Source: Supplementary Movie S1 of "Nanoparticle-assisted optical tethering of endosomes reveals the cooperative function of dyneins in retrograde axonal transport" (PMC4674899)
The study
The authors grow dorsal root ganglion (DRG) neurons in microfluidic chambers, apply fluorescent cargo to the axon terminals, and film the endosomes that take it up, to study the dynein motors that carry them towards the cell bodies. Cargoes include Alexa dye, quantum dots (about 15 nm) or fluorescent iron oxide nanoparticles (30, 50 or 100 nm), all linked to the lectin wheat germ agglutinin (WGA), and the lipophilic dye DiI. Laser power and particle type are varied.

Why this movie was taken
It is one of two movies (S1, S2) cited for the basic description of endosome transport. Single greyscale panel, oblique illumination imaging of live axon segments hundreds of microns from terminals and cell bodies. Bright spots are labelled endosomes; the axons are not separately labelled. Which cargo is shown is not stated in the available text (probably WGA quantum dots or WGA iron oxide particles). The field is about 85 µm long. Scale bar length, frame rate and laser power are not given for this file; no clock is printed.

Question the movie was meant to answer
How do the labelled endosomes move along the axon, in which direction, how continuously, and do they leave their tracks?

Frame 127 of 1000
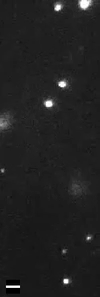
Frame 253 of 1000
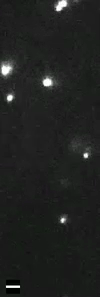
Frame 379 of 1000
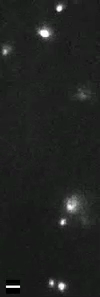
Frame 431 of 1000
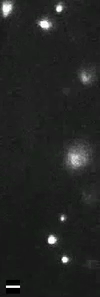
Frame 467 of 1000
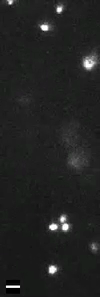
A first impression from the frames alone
Stalled endosomes shift backward when a runner passes them. Seen: in four close passes the stalled endosome is later found displaced toward the presumed terminals. The lower parked one is still for frames 1-58, then begins its terminal-directed creep after a runner overlaps it near 86. The tethered one goes back about 1.9 µm as a runner passes by 485. The exit one goes back about 1 µm as the largest bright endosome passes by 941, then recovers by 970. The small mid-field one lies about 1 µm farther back after the two-lobed carrier passes by 999. The notes treated each pass only as a test of blocking. Inference: dynein walking toward minus ends pushes its microtubule the opposite way, so cargo bound to a loosely held microtubule could ride backward; return flow of cytoplasm or direct contact could also do this. Counterexample: a parked exit endosome moved no more than about 0.3 µm when an endosome passed about 0.8 µm to its side by 921.

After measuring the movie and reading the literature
Backward slips of stalled endosomes need no passer
Stalled endosomes in this axon movie do slip backward by about a micron, but only one of the four claimed cases clearly starts as another endosome passes, and 6 of 10 counted slips happened with nothing passing close by, much like the jumps the authors already describe.

The tests that would settle this, many unselected passes with labelled microtubules, cannot be run on these files, and the pass-aligned tests that can be run are small and lean towards the claim without establishing it.

Endosomes here mostly run upward, towards the presumed cell bodies, but several park for hundreds of frames. Is a parked endosome pushed back when another overtakes it?

One of four claimed cases holds. The central endosome moves from 218.7 to 225.1 px (about 1.8 µm) as a runner overlaps it, and the two spots stay distinct. The terminal-side one does not move across its pass (-0.04 µm); it starts about 20 frames later and travels over 4 µm with no neighbour near. The exit one largely returns from a forward excursion, net 0.24-0.49 µm. The mid-field one was undetected for about 40 frames while others crossed, so its identity is not secure.

Slips also occur without passers. The central endosome dropped 2.8 µm at frames 287-299 with the nearest spot about 11 µm away. Leaving out the terminal-side run, I counted 10 slips of at least 3 px: 6 with nothing close, 2 with a neighbour-lane object nearby, 2 with a true same-lane passer. The three passes that did not prompt the claim average -0.06 µm, and none reaches 0.29 µm net.

Against my reading: pass windows hold 2 of 10 slips where 0.71 are expected (p=0.155), and 3 of 7 passes shift back by at least 0.29 µm where 1.24 are expected (p=0.063). The mean over seven passes is +0.39 µm against -0.14 µm at random (p=0.013), weakening to 0.06-0.25 with another window or without the doubtful case. Four of those seven were chosen because they moved.

S2's best candidate looks like an exchange of parked and moving endosomes. S3 and S4 show repeated jumps, mostly without a visible passer.

The source paper explains such jumps by a stretched tether and dynein release, and its Supplementary Fig. S5 shows recoils of about 1-2.5 µm in quantum-dot and DiI endosomes. It does not consider passers in what I read.

Seen: slips, with and without passers. Inferred: spontaneous recoil plus one anterograde run explains most of this movie (about 70%). Still possible: contact-triggered release in the closest passes (about 15%). Untested: any cause, including microtubule push-back, for which there is no positive evidence.

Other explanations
1. Contact or motor competition at very close passes, releasing a loaded endosome: about 15%. For: case 2 onset at overlap; case 3 recoil around contact; 2 of 10 slips in 7.1% of the time. Against: 0 of 3 unprompted passes respond, case 1 does not move across its pass; p values not decisive.
2. Microtubule pushed backward by the runner's dynein, carrying cargo: about 3%. Against: no response in most passes, slips without passers, case 1 moves on long after the runner has left. No microtubule label, so untested.
3. Cytoplasmic return flow: about 2%. Against: the large bright pass at 243 gives only +0.24 µm. Untested directly.
4. Identity exchange, blinking and blending as the main cause: about 10%. It may account for case 4, the raw positions in case 3 at 927-941 and the S2 candidate; it does not explain case 2.
5. Stage drift: excluded as a general cause, because the parked spot at y 8-12 does not move with the slips.

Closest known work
Nearest, opened: PMC4674899 (source paper). Same: backward slips of stalled retrograde endosomes, with QD and DiI examples, attributed to tether recoil after dynein detachment. Differs: no analysis of passers. Left as new: only the unproven coincidence of some slips with passes.
PMC13015778 (opened, passages only): hypothesis that tethered cargo can co-migrate with moving microtubules, built on nuclear migration; not passing axonal endosomes.
PMC10645962 (not opened, abstract opening only): cargos meeting blocked roads and traffic jams.
PMC10662051 (not opened, abstract opening only): dynein/kinesin vesicles reverse without regulators.
Eight searches on transport reversals, passing, crowding or drift, plus one for the authors' earlier work, showed no title or abstract opening reporting a stalled axonal cargo displaced backward by a passer; this covers openly licensed papers only.

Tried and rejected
Automatic tracking of S2 at low threshold returned mostly noise, so S2 was judged by kymograph and frames only. Exit-endosome positions at 927-941 were dropped because the runner had captured the track. The two left-lane merges at about 515 and 670 were left out of the pass statistics because identity through the merge cannot be assigned. The earlier statement that nearly all slips lack a passer was narrowed: 3 of the 13 come from one run, and 2 of the remaining 10 have neighbour-lane objects close by. No near-identical consecutive frames were found.

